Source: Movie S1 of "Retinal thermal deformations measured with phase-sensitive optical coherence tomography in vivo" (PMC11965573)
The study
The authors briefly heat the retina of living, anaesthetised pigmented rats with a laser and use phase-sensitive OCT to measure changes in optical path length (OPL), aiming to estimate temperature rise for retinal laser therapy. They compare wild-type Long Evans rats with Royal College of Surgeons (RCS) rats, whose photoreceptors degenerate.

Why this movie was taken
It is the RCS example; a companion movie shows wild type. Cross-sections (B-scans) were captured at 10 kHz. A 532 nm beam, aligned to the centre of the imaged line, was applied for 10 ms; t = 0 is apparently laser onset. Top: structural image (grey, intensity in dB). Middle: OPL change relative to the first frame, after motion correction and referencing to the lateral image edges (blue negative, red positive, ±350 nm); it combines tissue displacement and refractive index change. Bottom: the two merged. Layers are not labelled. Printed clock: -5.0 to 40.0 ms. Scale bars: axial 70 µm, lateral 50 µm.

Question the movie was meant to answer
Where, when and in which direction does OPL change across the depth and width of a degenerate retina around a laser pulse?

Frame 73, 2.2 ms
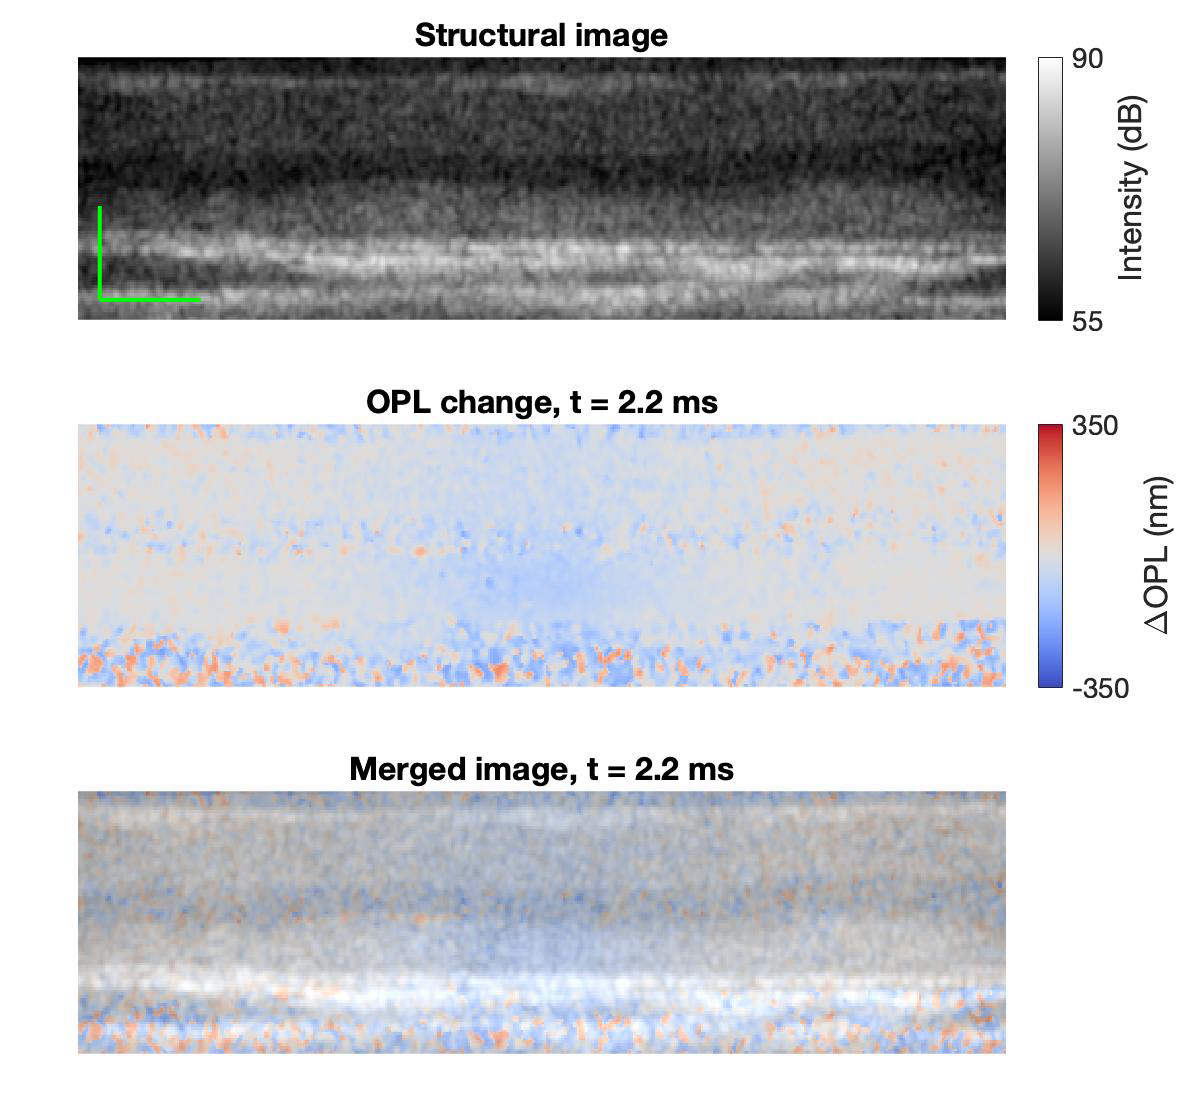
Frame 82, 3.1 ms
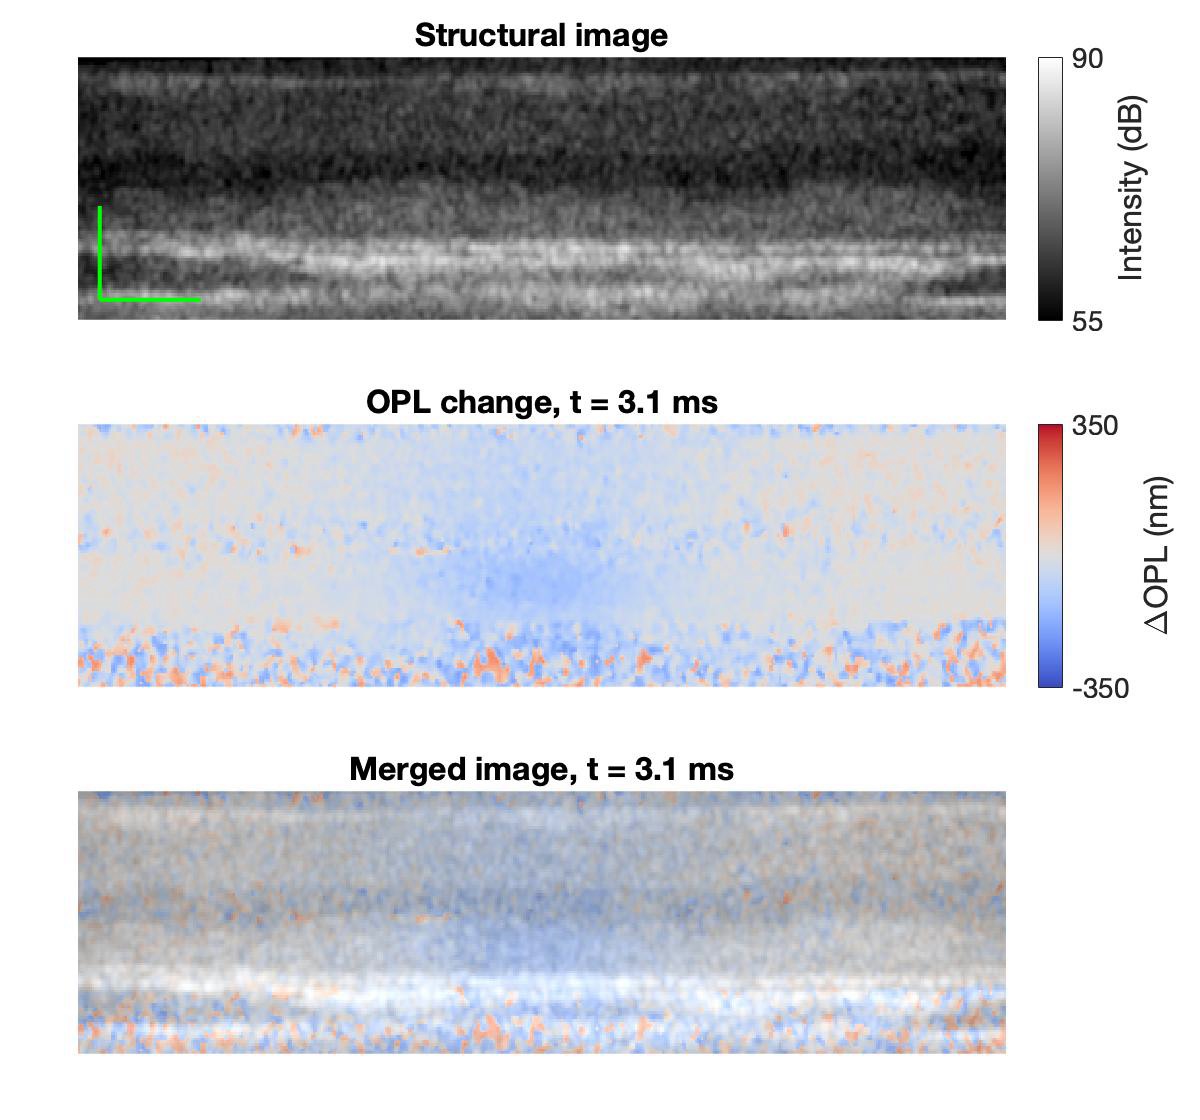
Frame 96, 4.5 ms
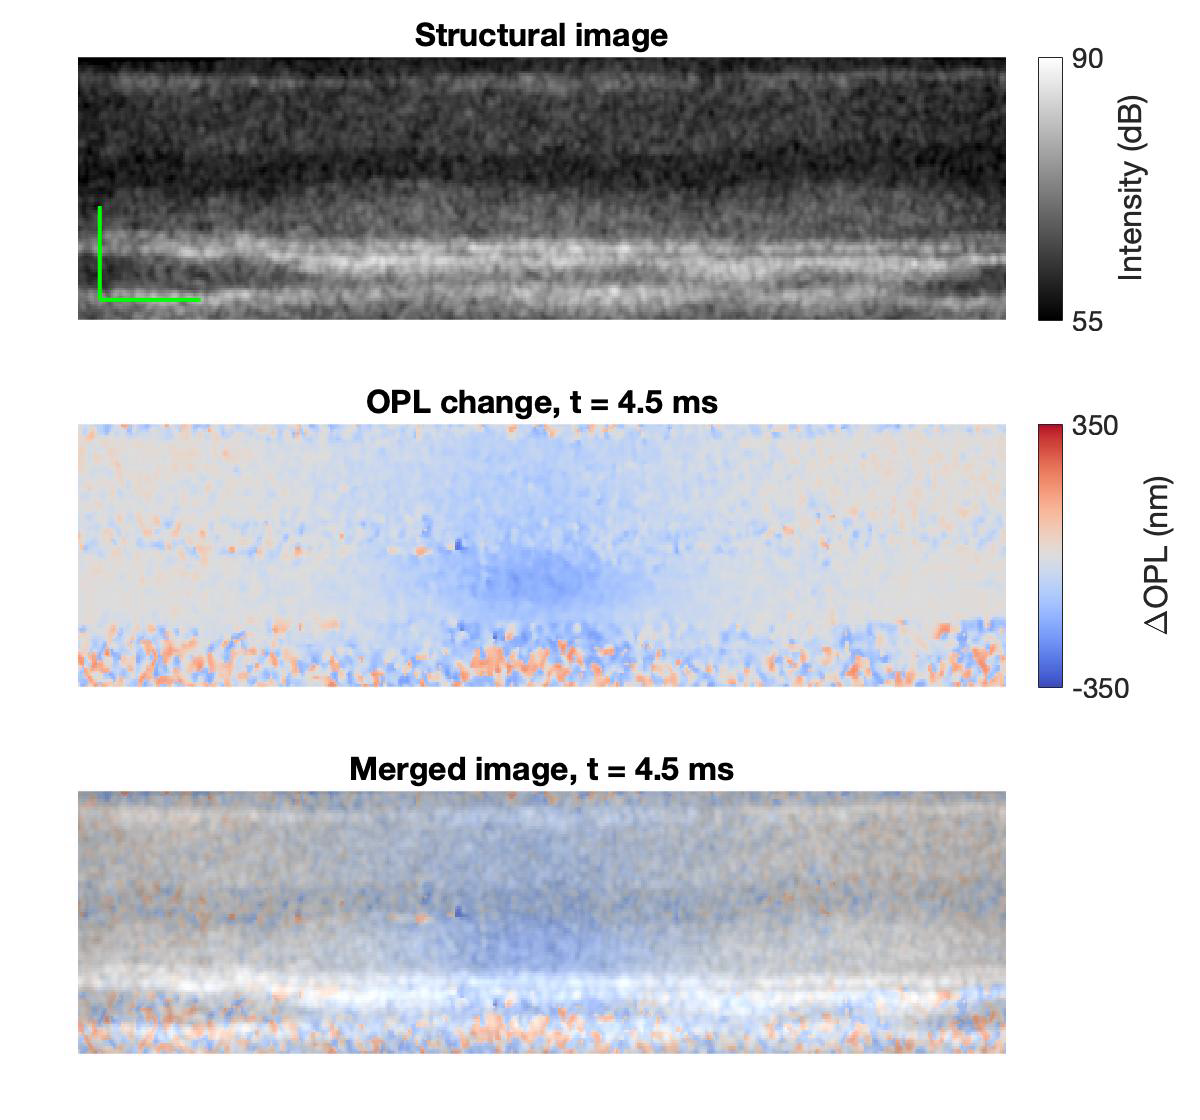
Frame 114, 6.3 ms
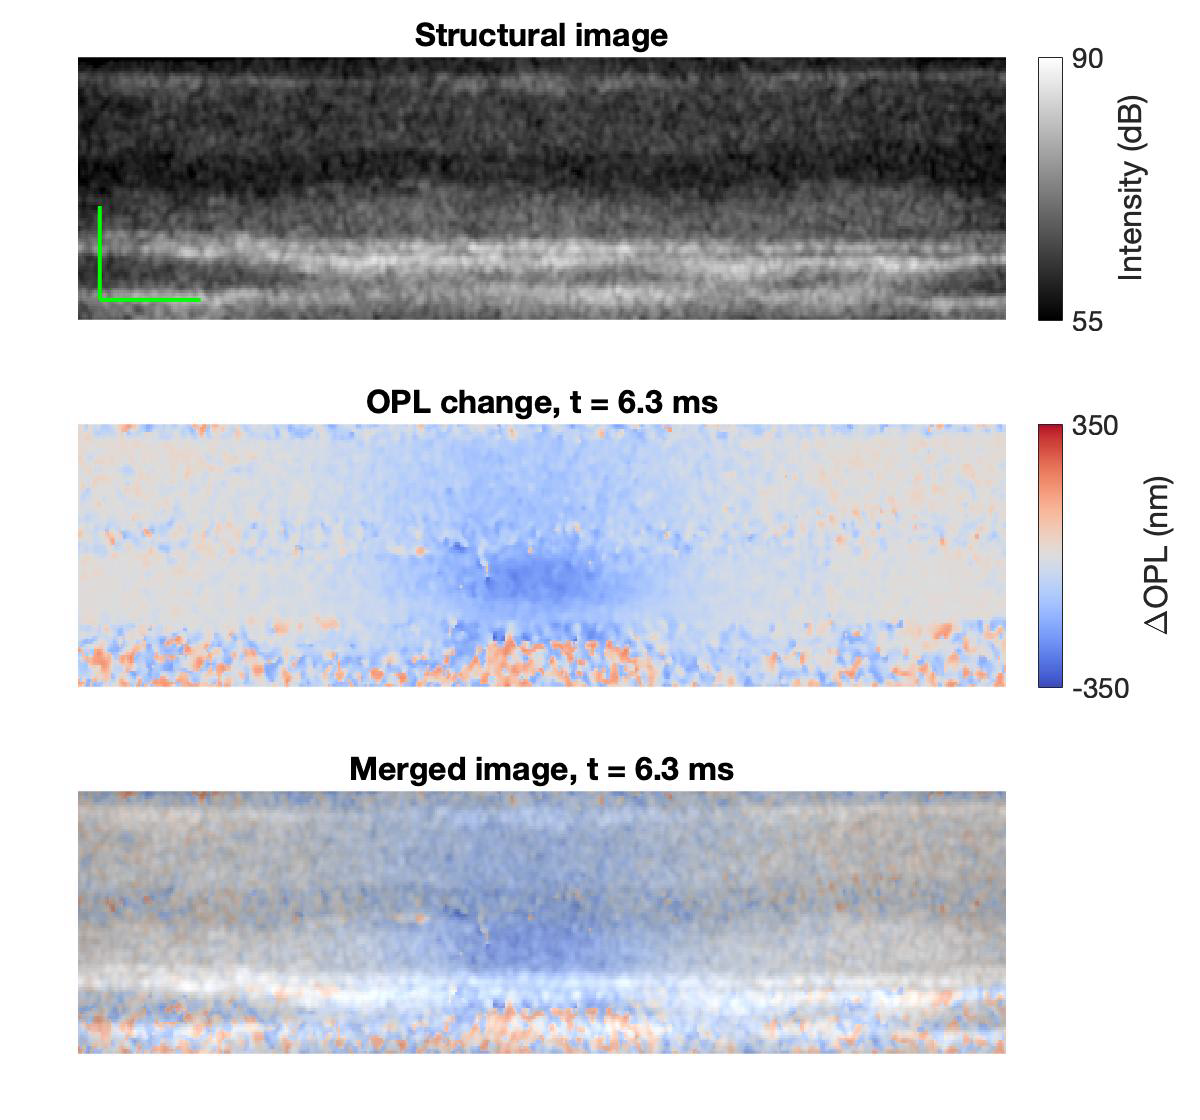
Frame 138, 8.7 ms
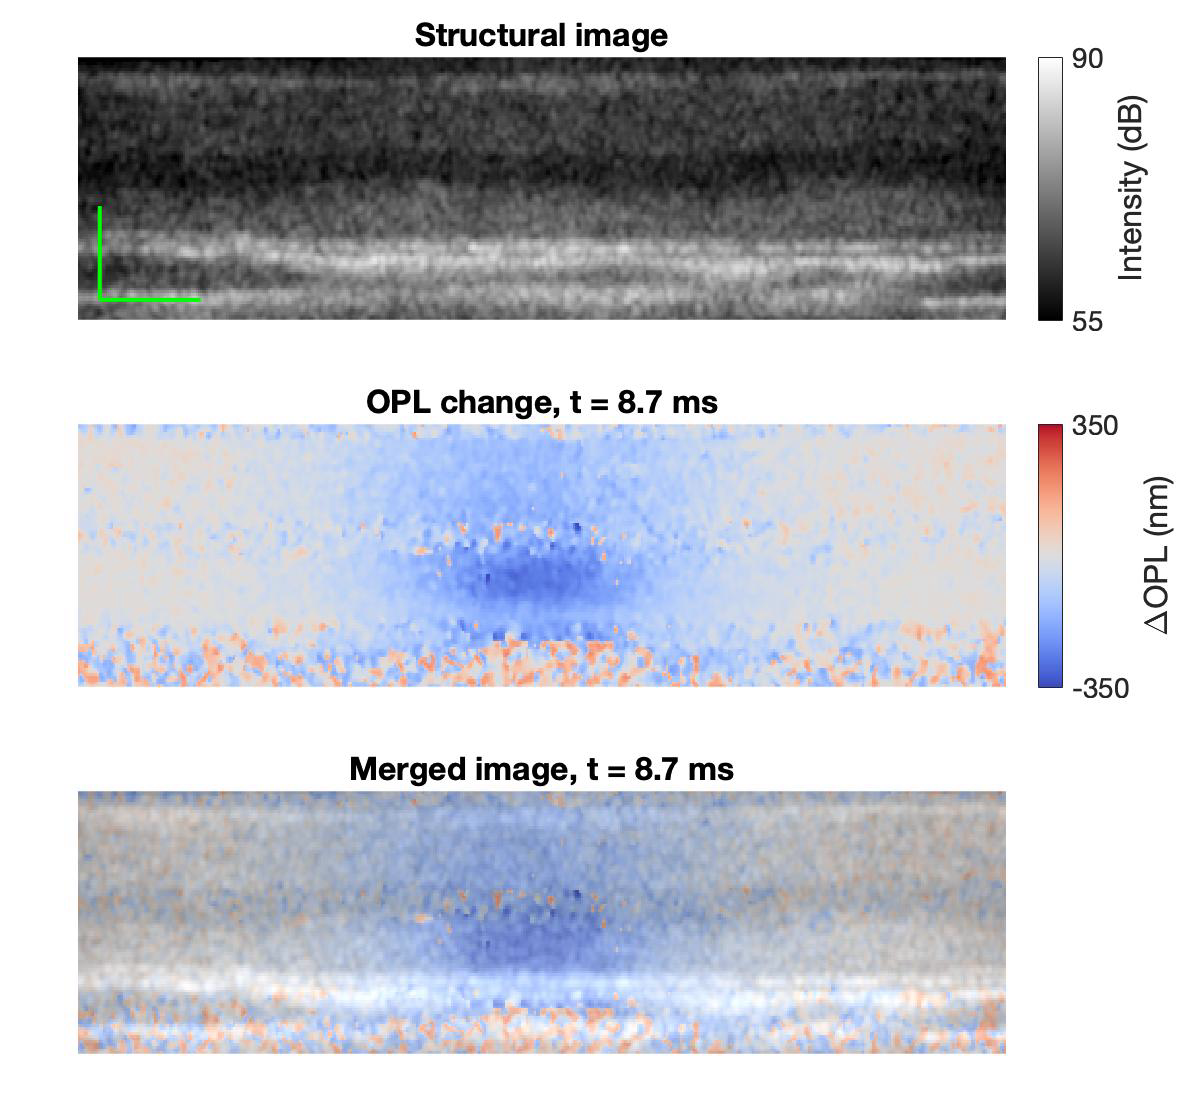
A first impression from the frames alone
The choroidal positive patch may be readable: its boundary and strength change as a wrapped phase contour should. Seen in frames: positive speckle under the beam is first deep, extends inward to the outer edge of the pigmented bands by about 6 ms, and retreats outward after about 13 ms. The patch looks paler, with near-neutral gaps, late in the pulse, and more saturated again around 13-14 ms while the retina is already relaxing. Inference: a shift growing past the negative phase limit would appear strongly positive, pale as it grows, strengthen again as it shrinks, then flip back to negative. That would turn the patch from unreadable into evidence of a large negative choroidal shift, possibly as large as the debris zone's. The strength change is judged by eye, and the first deep clusters are hard to separate from speckle present before the laser.

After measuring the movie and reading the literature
Red choroid patch likely hides inward shift
In one degenerate-retina movie, the layer under the heated spot looks as if it shifts the opposite way to the retina, but its timing fits a measurement that ran past its limit and flipped sign, so the choroid there probably shifts the same way as the retina, by an amount still uncertain (about 180-400 nm).

A brief laser pulse warms the pigmented layers at the back of the eye, and the retina above is pushed inward, which this movie shows as blue. In the degenerate (RCS) retina the choroid beneath the spot turns orange, as if it moved the other way. The reader proposed that this orange is a large blue shift that ran off the scale.

The requested proof is missing. Single voxels do not show dominant full-cycle jumps: 150 entries pass the limit and 342 pass zero. Simulated wrapped movies with similar scrambling fail the same way, so the test cannot decide.

The pattern itself is there. Positive pixels rise from 16% to 52%, dip to 40% at the end of the pulse, return to 55% and fade, while edges stay near 30%. The orange pales and strengthens again (105, 91, 113 nm). Its inner border stops at a processing line near Bruch's membrane: values run to about -340 nm above it but only about +/-205 nm below, matching the 210 nm limit for 840 nm light. So the choroid was left wrapped.

The best evidence ignores displayed sign. Over 1 ms steps, 18 of 21 blocks of choroid under the beam go negative in heating and recover afterwards, against 3 of 48 edge blocks; the pigmented band above does so in 7 of 7. The median is about -175 nm, close to that band's -185. The wild-type choroid does the same in 21 of 21 blocks, with a smaller median of -121 nm, and shows no orange patch.

Several measurements do not fit. The shortest steps give only -43 nm. The left-edge choroid drifts +119 to +138 nm, though without a matching reversal. Inner and deep choroid do not follow the mid-choroid phase trend. Increments suggest 180-230 nm, while the fade and mean phase suggest 300-400 nm, and no simulated shift fits all. Whether the choroid matches the debris zone (about -265 nm) is undecided. Phase jumps at dark speckles may add to the pattern.

The paper masks the choroid in its RCS map and reports nothing deeper than Bruch's membrane. Its model predicts negative movement there, and its raw wild-type map shows a similar red core in the outer segments. The patch is therefore probably a display artefact hiding an expected motion. Direction is supported in one RCS and one wild-type movie; size, mechanism and generality are untested.

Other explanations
1. Real positive choroidal OPL change, about 5%: should grow with heating, but sign-free increments are negative in 20 of 21 RCS centre blocks and 21 of 21 wild-type blocks (1 ms lag).
2. Speckle decorrelation or blood flow as the main cause, about 15%: coherence is low (0.1-0.5) and does not recover, edges decorrelate too, and the left edge drifts positive by over 100 nm. Against: edges lack the pulse-locked reversal (3 of 48 edge blocks against 18 of 21), and zero-shift simulations give no net shift. It surely adds noise and probably spoils single-voxel tracking.
3. 2pi jumps at dark speckles that mimic wrapping (PMC13677722): may add ring-like borders. No reason to track RPE in time and width; not tested separately.
4. Display blending of +/-200 nm pixels making neutral gaps: a smoothing step was in the simulations; -185 and -260 nm with it did not give the mid-pulse dip. Actual movie compression was not modelled.
5. Bulk-motion or lateral-reference error: unlikely for the centre, since RPE at the left edge stays near zero (-20 to +17 nm) while choroid there drifts; RPE at the far right bin shows +58 to +79 nm, so referencing is not perfect.

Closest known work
Nearest: PMC11965573 (source; opened). Same data; models negative choroidal displacement and shows a wrapped-looking band in Fig. S3C, but masks the choroid in Fig. 1d. Left as new: a sign-free reading of choroidal shift from the movies, in one RCS and one WT rat.
PMC8884196 (opened, passages): phase OCT of pulsatile choroid motion in mouse by inter-frame phase; no laser heating.
PMC4894600 (opened, passages): displacement during photocoagulation in ex vivo pig retina by correlation; cites earlier phase-sensitive work that I did not open.
PMC13677722 (opened, passages): 2pi jumps at dark speckles mistaken for wrapping; a rival, not a retinal study.
PMC11843479 and PMC10522524: not opened, search listings only.
No printed measurement of choroidal OPL change in sub-damage laser heating turned up; open-access coverage only.

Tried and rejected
Single-voxel jump counting: against the claim on its face (150 limit, 342 zero), then shown not to discriminate. Absolute circular mean unwrapped in time: slips whole cycles at low coherence (inner choroid ends near -480 nm). 0.1 ms increments: about -43 nm; simulations underestimate at this lag but not by that much. Sizing the shift by simulation: no one value fits lag sum, mean phase, positive fraction and fade together. Zero-shift simulation: no net shift and no fade. First script failed on an import.

